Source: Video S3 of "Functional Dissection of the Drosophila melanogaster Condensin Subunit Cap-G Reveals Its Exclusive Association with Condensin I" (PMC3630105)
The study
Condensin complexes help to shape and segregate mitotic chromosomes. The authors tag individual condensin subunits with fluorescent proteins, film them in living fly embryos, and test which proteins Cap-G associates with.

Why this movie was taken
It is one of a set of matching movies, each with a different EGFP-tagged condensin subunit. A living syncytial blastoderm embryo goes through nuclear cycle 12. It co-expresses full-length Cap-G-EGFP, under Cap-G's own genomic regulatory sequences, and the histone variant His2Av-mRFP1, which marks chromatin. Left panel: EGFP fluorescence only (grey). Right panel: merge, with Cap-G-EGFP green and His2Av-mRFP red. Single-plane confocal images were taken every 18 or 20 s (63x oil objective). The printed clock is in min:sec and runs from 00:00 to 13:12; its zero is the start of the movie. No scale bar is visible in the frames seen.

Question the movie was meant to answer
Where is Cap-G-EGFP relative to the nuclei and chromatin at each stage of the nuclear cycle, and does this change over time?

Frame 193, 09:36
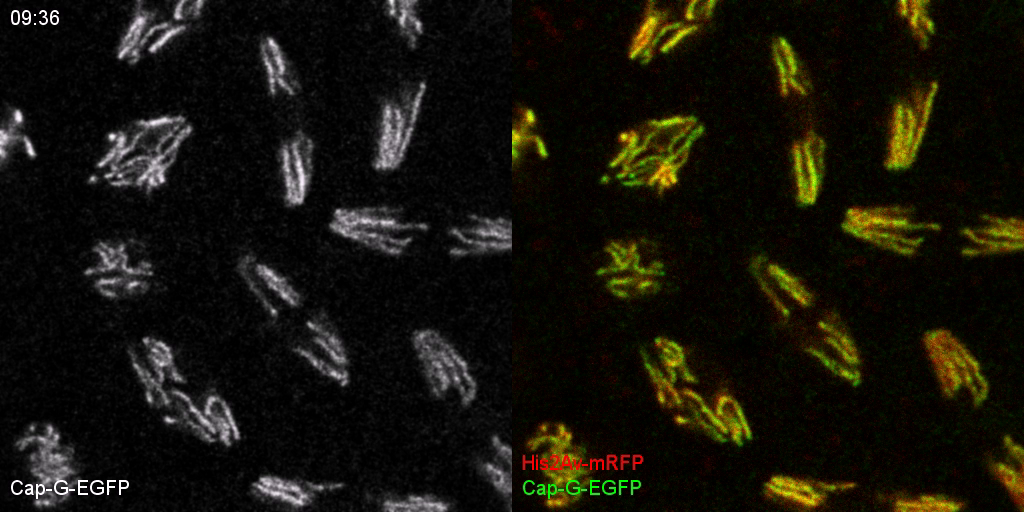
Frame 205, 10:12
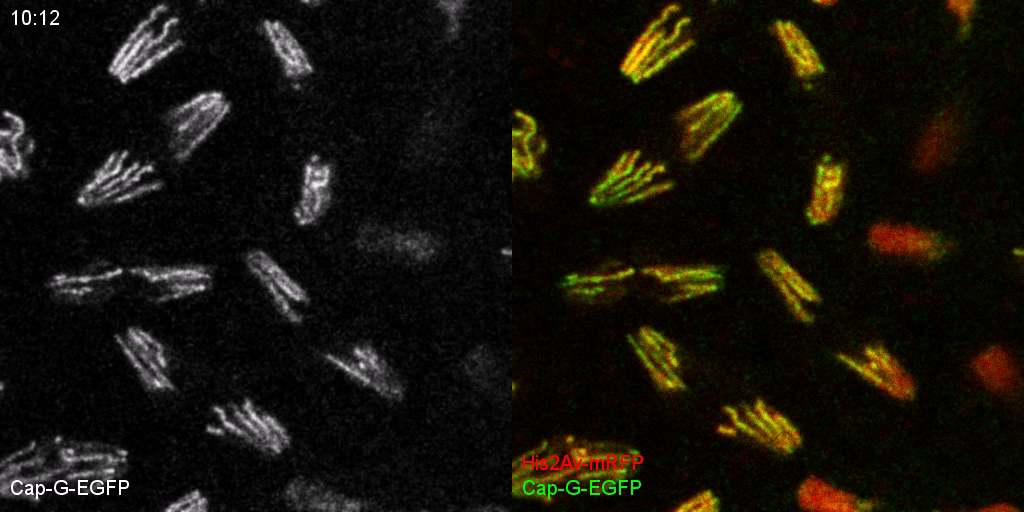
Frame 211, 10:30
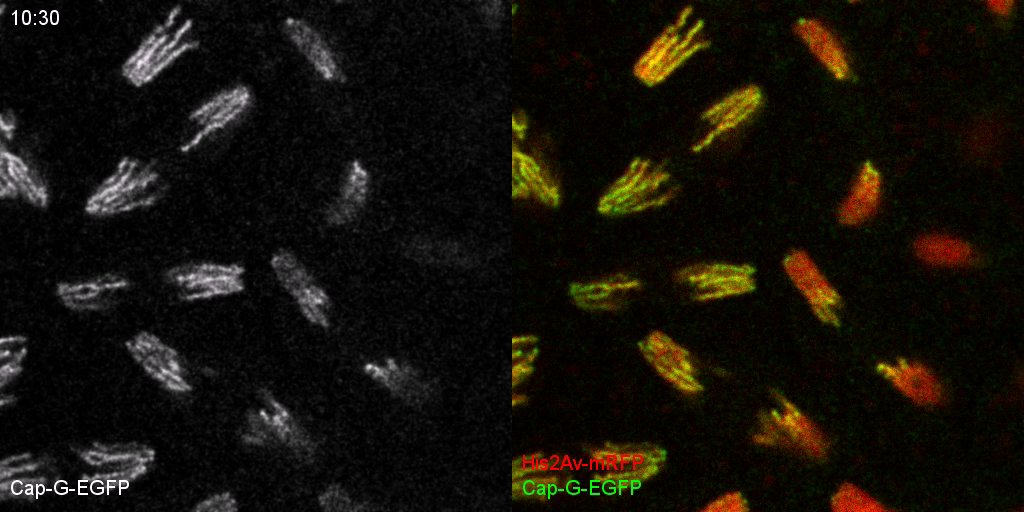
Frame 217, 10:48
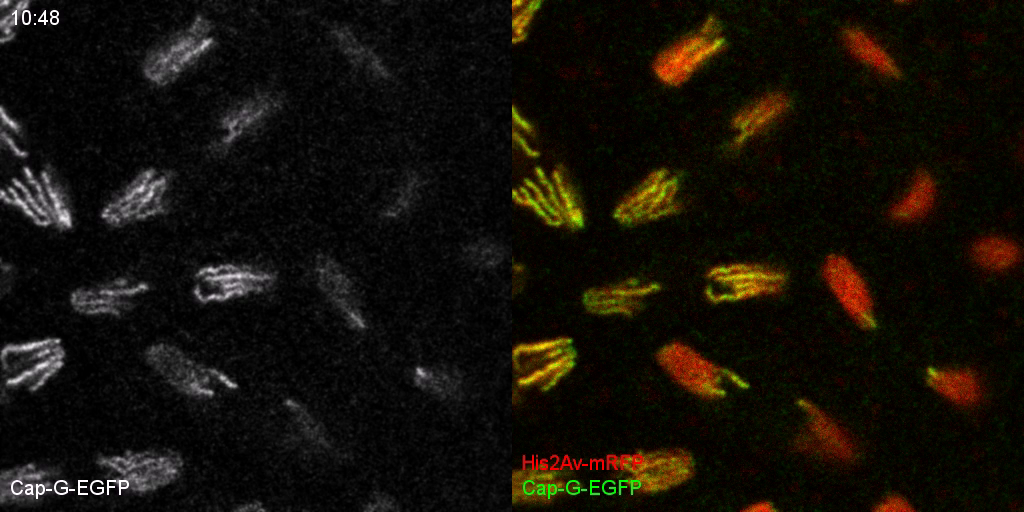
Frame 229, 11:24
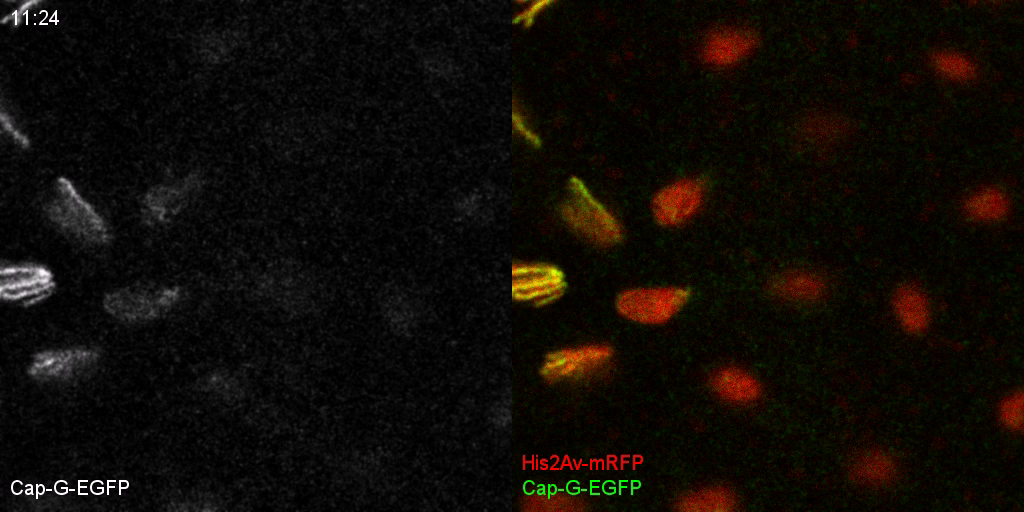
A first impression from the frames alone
Within a pair, the sister nearer the early-dividing side releases Cap-G first, so timing may be set below the scale of one spindle. Seen: the central nucleus's lower daughter starts clearing at 10:12 while its sister is still lined. The lower-left neighbour's lower sister leads at 10:30. The left-hand nucleus's inner daughter leads at 10:48. The upper-left pair shows the same direction, though focus contributes there. In each case the earlier sister lies toward the side that entered mitosis first. In the central nucleus's far sister, loss still starts at its outer pole end, so its local front runs against the field-wide order. Inference: a travelling cytoplasmic exit signal sets when each daughter starts, and a separate spindle-linked cue sets the order within it. The notes treat timing mostly as per nucleus and mention a sister lag for only one pair.

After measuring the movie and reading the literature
Sister nuclei shed a chromosome protein seconds apart
In one fly embryo whose nuclei divide in a slow wave, the daughter nucleus nearer the wave's origin shed the chromosome protein Cap-G about 6 to 15 seconds before its sister in 4 of 5 measurable pairs, and the fifth pair, lying across the wave, showed no clear difference.

Two gaps come first. The large sister lag rests on one embryo, since the other cycle-12 movies do not repeat it, and no z-stack or kinase sensor exists to test focus or cause.

In early fly embryos, nuclei share one cytoplasm and divide in waves. Here the wave runs from right to left: nuclei on the right condense first (n=7) and lose the condensin subunit Cap-G first (17 nuclei). The first reader claimed that the two daughters of one nucleus follow the same order.

The pixels agree. In 4 of 4 pairs the reader named, the daughter nearer the early side reached half-loss first, by 9.5, 11.9, 6.0 and 14.8 s, with intervals excluding zero. A fifth pair, lying nearly across the wave, differs by 1.8 s, not distinguishable from zero. Images are 18 s apart, so these times are interpolated; the order holds at every threshold. Of three pairs cut by the frame, two agree and the right-edge pair does not.

The lag is smaller than the wave alone would give, 18-25 s, pooled about 0.4-0.5 of it, and it does not scale well from pair to pair. I infer that a shared anaphase onset partly aligns sisters.

Inside all 10 daughters, loss is ahead at the pole end at the main transitional frame, though some are level or reversed earlier or later. In far sisters this opposes the wave, so a second cue is needed. The order recurs in 18 of 18 daughters with Cap-D2 and SMC2 and fits the published midzone Aurora B-Cdk1 gradient.

The SMC2 embryo is near-synchronous and shows no sister lag (4 of 4), as expected. The Cap-D2 embryo has a faster wave and is inconclusive: three of five pairs fit, one is opposite.

Focus is the main artefact. The leading sister is brighter in red early in loss and dimmer later, yet has the lower Cap-G ratio both times, and 50 of 55 matched positions show the lead. Unequal travel from the midzone was tested crudely; the leading sister is clearly farther in only one of four pairs.

The paper averages per nucleus and does not mention sister timing, although Figure 1A appears to show these nuclei. The nearest paper opened, on mitotic wavefronts, averages the two daughters' positions. What remains new is the sister lag: a finer-scale case of a known wave, awaiting other slow-wave embryos, faster z-stacks and a Cdk1 sensor.

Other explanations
1) Focus/depth, needing a z-stack that does not exist. For: later in loss the leading sister is dimmer in red (A, B, C, D: 4 of 4). Against: at the earlier loss frame it is brighter in red in 4 of 4 and already has the lower ratio; matched fifths along the nucleus show the lead in 50 of 55 comparisons. The 5 exceptions include A at frame 217, whose two equator-side fifths reverse. Before clearing, red and ratio correlate negatively (r -0.43, n=25), so brightness could slightly bias the early frames towards a lead. About 0.15.
2) Unequal travel from the midzone (ruler). Crude test, plate position carried along by the drift of the other spindles: the leading sister is clearly farther in 1 of 4 (A), about level or nearer in B, nearer in C, and mixed then nearer in D. Does not favour this rival, but the midzone is not marked. About 0.1.
3) Random sister asynchrony: 4 agreeing signs have chance 1 in 16; S2 gives a noise scale of 0-3 s. About 0.08.
4) A timer fixed per spindle at anaphase onset predicts zero lag: against A-D. A pure wave predicts 18-25 s: disfavoured by 6-15 s.
5) Bleaching or repeated frames do not order sisters by direction.

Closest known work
Nearest opened: PMC3813724 (passages), metaphase and anaphase wavefronts in syncytial fly embryos. Same wave; after division it uses the average position of the two daughters, and in the passages read does not time sisters. New here: the lag between sisters.
PMC6706241 (passages): midzone Aurora B-Cdk1 gradient, condensin I named as a substrate to be dephosphorylated. Explains the pole-first order; no syncytial wave or sister lag in the passages read. It cites Huang and Raff 1999 on cyclin B in fly embryos, which I could not open (guessed id failed).
PMC10040841 (passages): review of Aurora gradients; no sister lag seen.
PMC5703609 (opening only): Ran-GTP and condensin release in fission yeast.
Deneke 2016 on Cdk1 waves: seen only as a citation in PMC6027435, not read. It could contain sister timing.
Ten searches found no report of wave-ordered sister lag; key papers outside the open collection were not checked.

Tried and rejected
Frame-cut pairs: one against, two for, none counted. Pair under the printed label: about 2 s, contaminated. Normalised curves: Cap-G lags keep their sign but shrink for D (9.4 s) and S1 agreement disappears, so S1 is not support. Without drift correction the lag/wave ratio came out nearer 0.6; the corrected 0.41-0.54 is used. Ruler test: crude, does not favour that rival. Prophase texture at frame 109 no longer orders with x, when the earliest nuclei are already forming plates.

